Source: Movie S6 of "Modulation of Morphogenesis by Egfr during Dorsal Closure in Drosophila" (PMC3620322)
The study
Dorsal closure is the stage of fly embryogenesis at which a dorsal opening in the epidermis, spanned by an extra-embryonic sheet of large flat cells called the amnioserosa, is dealt with by the embryo. The authors alter Egfr signalling in the epidermis, the amnioserosa or the whole embryo, and examine tissue shape, gene expression and cell death.

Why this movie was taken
It is the reference movie, to be compared with Egfr mutant embryos carrying the same marker. A living Drosophila embryo expresses Ubi-DEcadherin-GFP (label in the frames), which shows cell outlines; the paper treats it as wild-type for Egfr. The movie is a single greyscale panel, brighter meaning more GFP signal. Imaging was time-lapse confocal microscopy with a 20X objective, shown as projections; embryos were mounted in a hanging drop to avoid compression. The file has 60 frames. The frame interval is not stated, and no clock or scale bar is evident in the supplied frames.

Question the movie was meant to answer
How do the shape and size of the amnioserosa, its cells and the surrounding epidermis change over time in an embryo without an Egfr mutation?

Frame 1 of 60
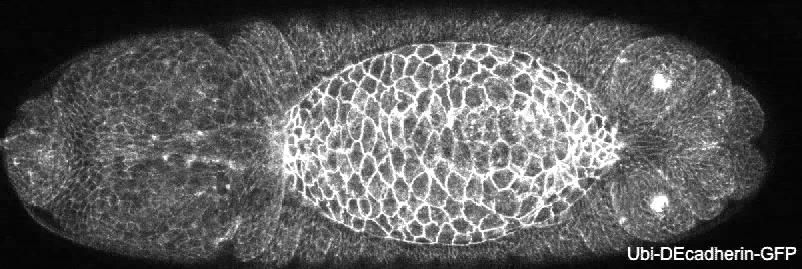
This embryo is in dorsal closure, just after germ-band retraction, and the amnioserosa still spans a wide, eye-shaped dorsal opening between the head and the tail, where paired bright spots probably mark the posterior spiracles. DE-cadherin-GFP labels adherens junctions, the adhesive belts coupled to cortical actomyosin, so it outlines the large polygonal amnioserosa cells and, more faintly, the small, crowded epidermal cells.

In other studies of closure, amnioserosa cells contract their apices in actomyosin pulses and some drop out of the sheet. Leading-edge epidermal cells assemble an actin cable and stretch dorsoventrally, and the two flanks are zipped together at the corners, or canthi. Egfr signalling is intact here, so this embryo sets the normal pace and geometry against which mutants, with possible changes in cell death or tissue shape, can be judged.

At this moment the margin is a smooth arc, consistent with tension along it, and the flanking epidermis looks finely striped perpendicular to it, suggesting elongating cells. Amnioserosa cells are broad centrally but small and crowded at both canthi, so apical area already differs by position. Some central junctions look blurred and granular; whether that reflects contracting apices or signal from underlying layers cannot be settled from one frame.

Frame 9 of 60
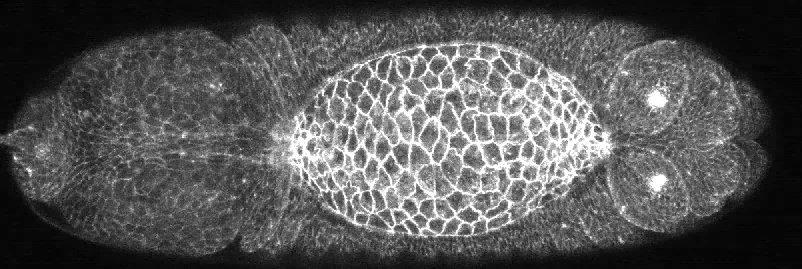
The dorsal opening has begun to shrink slowly. Both canthi move inward and the flanks draw in slightly, so the amnioserosa loses roughly 5% of its length and somewhat less of its width while the margin stays a smooth arc. Such even inward movement fits amnioserosa contraction plus tension along the margin; early zipping may contribute, but no new seam is resolved.

The tail epidermis changes more: the probable posterior spiracles converge steadily and symmetrically toward the dorsal midline, closing about a third of their separation. Symmetry argues against embryo roll and suggests that the caudal flanks are being drawn together, ahead of much lateral narrowing.

Amnioserosa cells change outline from frame to frame, some broadening as neighbours narrow, without an obvious sheet-wide collapse. This is compatible with pulsed apical contraction, though sampling is too coarse to establish a rhythm. The blurred central junctions noted earlier have sharpened into continuous outlines, so that blur was transient, either from apical remodelling or projection depth, rather than lasting junction loss.

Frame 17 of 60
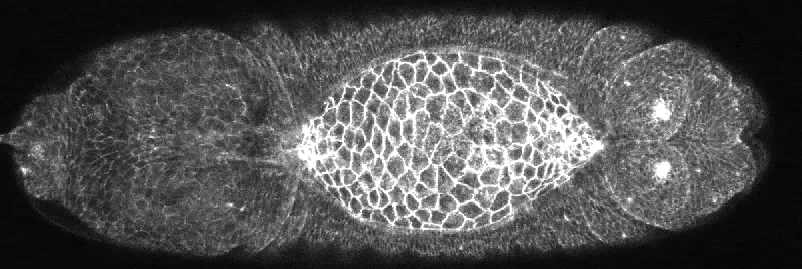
Closure now advances on both axes: the amnioserosa loses roughly 6% of its length and a similar fraction of its width, so lateral narrowing has caught up with shortening. The flanking epidermis spreads dorsally as the opening shrinks. Toward the tail, the margin changes from a rounded arc to nearly straight sides meeting in a sharper wedge, as expected if the flanks are drawn together at the canthus. Early zipping there is plausible, but no seam is resolved.

Amnioserosa cells near the posterior canthus become narrower and more crowded, and their DE-cadherin outlines merge into a brighter cluster. Concentration of junctions by apical shrinkage could explain this without more cadherin being made. Larger central cells still change shape unevenly, and granular signal returns there, so the sharpening noted earlier was temporary; no cell can be confidently said to leave the sheet.

The probable spiracles converge by another third or so, showing that the tail epidermis keeps moving dorsally alongside closure.

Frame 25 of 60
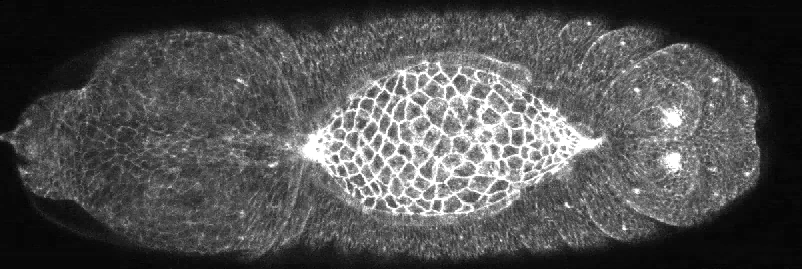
Closure narrows the amnioserosa proportionally more than it shortens it: width falls roughly 14%, end-to-end length only about 3%, or about 7% when the condensed points at the canthi are left out. Measured without those points, flanks and canthi advance over similar distances, so the stronger narrowing reflects an opening that is longer than wide. The change is gradual, favouring sustained tissue shrinkage over one sudden contraction.

Amnioserosa cells are becoming smaller, most clearly in the posterior half, while those along the margin lie flattened parallel to it. Individual outlines still fluctuate, so net apical contraction probably accumulates through uneven shape changes. DE-cadherin junctions condense into solid bright points at both canthi, and the posterior one draws out into a short tail, consistent with cells being gathered where the flanks meet; an epidermal seam is still unresolved.

A dimmer crescent beside the margin becomes conspicuous, especially on one posterior flank. It may be peripheral amnioserosa tucking beneath advancing epidermis, or an epidermal fold or deeper tissue in projection. The probable spiracles converge by another quarter.

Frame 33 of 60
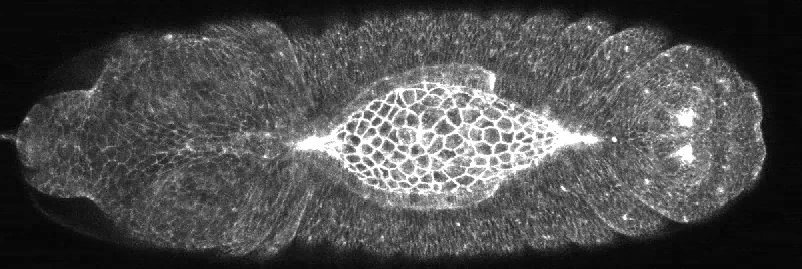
Closure accelerates: the amnioserosa loses about a quarter of its width and its resolvable cell field shortens by roughly 15%, so canthus advance now adds strongly to lateral narrowing. Bright DE-cadherin tails lengthen at both ends, while the outer tip of the posterior one barely moves. The flanks are therefore probably meeting progressively there, with compacted amnioserosa gathered along or beneath the join; this strengthens the case for zipping, though individual seam contacts remain unresolved.

Amnioserosa cells shrink across the sheet, small apices spreading inward from the posterior canthus. Just anterior of the sheet's centre, one apex wedged between two larger neighbours narrows to a slit and closes around frames 28–31, leaving a bright junctional focus where its neighbours meet. That is the outline of a cell leaving the sheet; in other embryos delaminating cells close into a rosette or a new junction, mostly in the anterior half and at the posterior canthus (PMC12402285). Its descent and any death are not visible here.

The dim crescent now flanks both sides and widens because the bright cell field withdraws faster than the crescent's outer edge. Faint patches about the size of amnioserosa cells show within it, which, with the pairing, fits epidermis overlapping peripheral amnioserosa, although a fold or deeper tissue remains possible. The probable spiracles converge by only about another 15%.

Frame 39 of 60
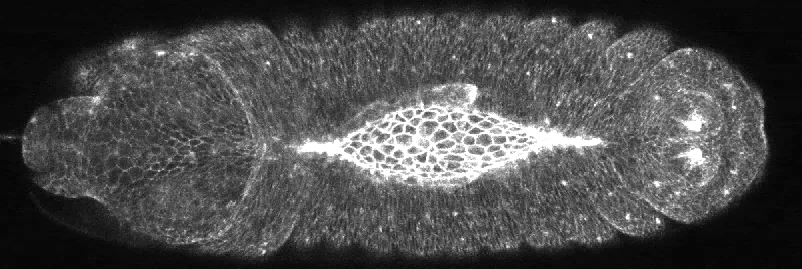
The flanks now close mainly from the sides. The exposed amnioserosa loses nearly 30% of its width and about 15% of its length, while the compact DE-cadherin tails lengthen inward from almost fixed outer tips, supporting continued zipping at both canthi. Amnioserosa apices shrink and many, especially posteriorly, become elongated head-to-tail, as expected when a sheet narrows faster than it shortens. The bright junctional focus left where a central apex closed stays in place between its neighbours and no apex reopens there, so that cell's loss from the surface appears lasting.

The dim crescent nearly vanishes on one flank and shortens to a blunt lobe on the other as epidermis advances. The lobe's bright posterior end draws forward along with the shrinking margin, which fits progressive covering of peripheral amnioserosa; a fold or deeper tissue cannot be excluded.

In the head, a curved ridge becomes continuous across the dorsal midline, probably the dorsal fold of early head involution. The probable spiracles have almost stopped converging but are still carried slowly toward the tail pole, away from the fixed posterior tail of the amnioserosa. The tail epidermis is therefore now lengthening along the body axis rather than drawing together across it.

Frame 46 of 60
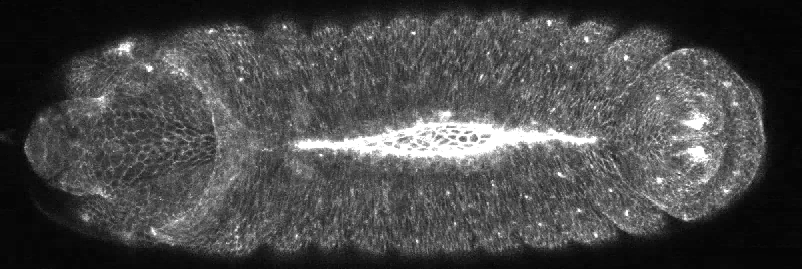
The flanks bring closure near completion: the exposed amnioserosa loses over half its width and its resolvable cell field shortens by about 40%. The width falls by a similar amount each frame, so the larger fractional loss need not mean stronger force, only a smaller opening. The DE-cadherin-rich tails keep almost fixed outer tips and lengthen inward, as expected from zipping at both canthi.

Amnioserosa apices shrink to slits elongated head-to-tail, with a few rounder ones left just posterior of centre. Their crowded junctions merge into a near-solid band, partly through display saturation, so the fate of the earlier central focus cannot be followed.

The blunt lobe shrinks to a small spot, its posterior end drawing forward and inward with the margin. Tissue attached to the closing sheet would behave this way, so peripheral amnioserosa being drawn in and covered is now the more likely reading than a fixed epidermal fold.

The head ridge advances steadily forward over the dorsal head, supporting its identity as the dorsal fold of head involution.

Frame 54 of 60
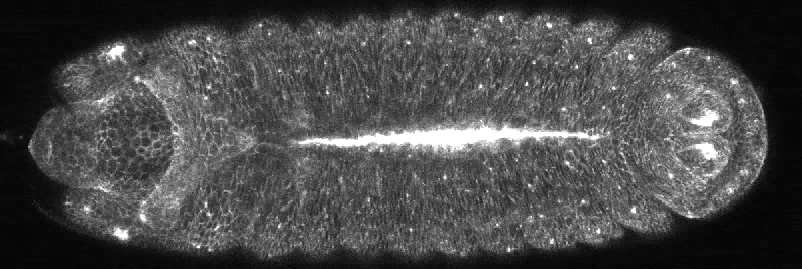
The flanks appear to finish closing the dorsal opening. The last resolvable amnioserosa apices, concentrated near the centre, thin to slits and then vanish about halfway through the interval. The DE-cadherin-rich band narrows by nearly half, mostly before those outlines disappear and only slightly afterwards, as expected once opposing flanks meet and little exposed tissue remains to contract.

The band keeps its length and still saturates the display, so junction-rich amnioserosa has probably been compacted and internalised beneath the join rather than lost at once; whether its signal has begun to fall cannot be read from clipped values. In other studies, the internalised amnioserosa degenerates by apoptosis (PMC12402285); no death is identifiable here, and saturation hides the seam itself. The lateral spot also disappears into the band, consistent with peripheral amnioserosa being covered. Flanking epidermal cells still look stretched toward the midline, so they have not visibly relaxed.

In the head, the dorsal fold keeps advancing over the dorsal head cells, while a wedge of clearly outlined epidermal cells emerges behind it at the midline. Head involution therefore continues after lateral closure slows.

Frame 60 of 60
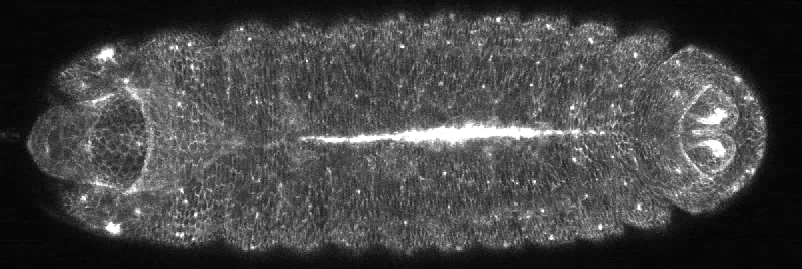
Lateral closure has ended, and the embryo now mainly remodels its two ends. In the head, the dorsal fold advances steadily forward, reducing the exposed dorsal head by roughly a third. Both its lateral ends swing inward to meet the bright edges of the lateral head, on one side pulling clear of the bright spot there while the other end stays beside its spot, so the exposed head cells become enclosed in an oval. The fold's rim changes from granular to a smooth, continuous line. This suggests a taut leading edge, possibly an actomyosin cable, but cadherin alone cannot show that.

At the tail, the epidermis builds a sharp, continuous rim around the probable spiracles late in the interval, plausibly a fold of spiracle morphogenesis.

The DE-cadherin-rich band thins slightly, its anterior end fades and its posterior tip breaks into dots, as expected if compacted amnioserosa sinks or disperses beneath joined epidermis. No dying cell is identifiable. Flanking cells stay dorsoventrally elongated to the end, with no clear relaxation, and the opening does not reappear. With Egfr intact, closure therefore appears complete and holds while head involution continues.

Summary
Dorsal closure replaces an exposed amnioserosa with continuous epidermis. In other studies, pulsed amnioserosa contraction, a tense leading edge and zipping at the canthi share this work; here DE-cadherin-GFP shows shape, not force. The frame interval is unknown, so timing is by frame.

From frames 1 to 17 the amnioserosa shortens and narrows by about a tenth on each axis. Its cells change outline unevenly and crowd at both canthi, while the probable spiracles converge. By frame 33 the exposed sheet has lost roughly 60% of its starting area, its apices are smaller, and junction-rich tails extend from both ends, consistent with zipping. One apex just anterior of centre closes around frames 28–31 and leaves a lasting bright focus, probably a cell leaving the sheet. The flanks then close mainly from the sides, reducing the remaining apices to slits by frame 46; these vanish midway through frames 46–54. The compacted amnioserosa persists as a bright band, probably internalised. Flank cells stay dorsoventrally stretched. A probable dorsal fold advances over the head from about frame 39 to 60, as head involution continues.

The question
With Egfr intact, the amnioserosa changes from a wide ellipse to a pointed spindle, then a narrow midline band. It narrows proportionally more than it shortens, and no open gap remains (frames 1, 17, 33, 46, 60). Its large polygonal cells shrink unevenly, crowd first at the canthi and end as head-to-tail slits (frames 33–46). The flanking epidermis spreads dorsally to meet at the midline, with cells elongated toward it.

The movie answers clearly for tissue shape and visible cell shrinkage, but only partly for epidermal cell size, the number of cells lost and final seam contacts, because of limited resolution and saturation. Absolute rates are unavailable. One embryo cannot show variability or Egfr's role; that needs the mutant comparison.

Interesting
First, the probable spiracles make over 90% of their convergence before frame 33, while the opening narrows fastest afterwards; they then drift toward the tail pole as the tail epidermis lengthens. Others take the spiracles' first meeting as the onset of closure (PMC12402285), so this order is probably normal. Its driver is uncertain, perhaps late germ-band retraction or tail morphogenesis. Laser cuts at the posterior canthus, with spiracle tracking, would test mechanical coupling.

Second, dim crescents flank the exposed cells around frame 33, then shrink with the margin to a spot at frame 46 and disappear. Epidermis may cover peripheral amnioserosa before the flanks meet. I am moderately confident; a fold or deeper tissue could look similar. A companion embryo with the same junction marker and intact Egfr shows only faint, narrow bands there, so the crescents' size is not a fixed feature of closure. Optical cross-sections with separate amnioserosa and epidermal markers would decide.

Third, the junction-rich band thins but keeps most of its length through frame 60. Compacted amnioserosa may remain as a cohesive rod after covering, rather than dispersing or dying at once; in a companion wild-type embryo with amnioserosa-driven GFP, the tissue likewise compacts into a narrow, continuous rod. Persistence is clear; cell state and depth are not. Unsaturated deep imaging with an amnioserosa-specific nuclear marker and a caspase reporter would test this.

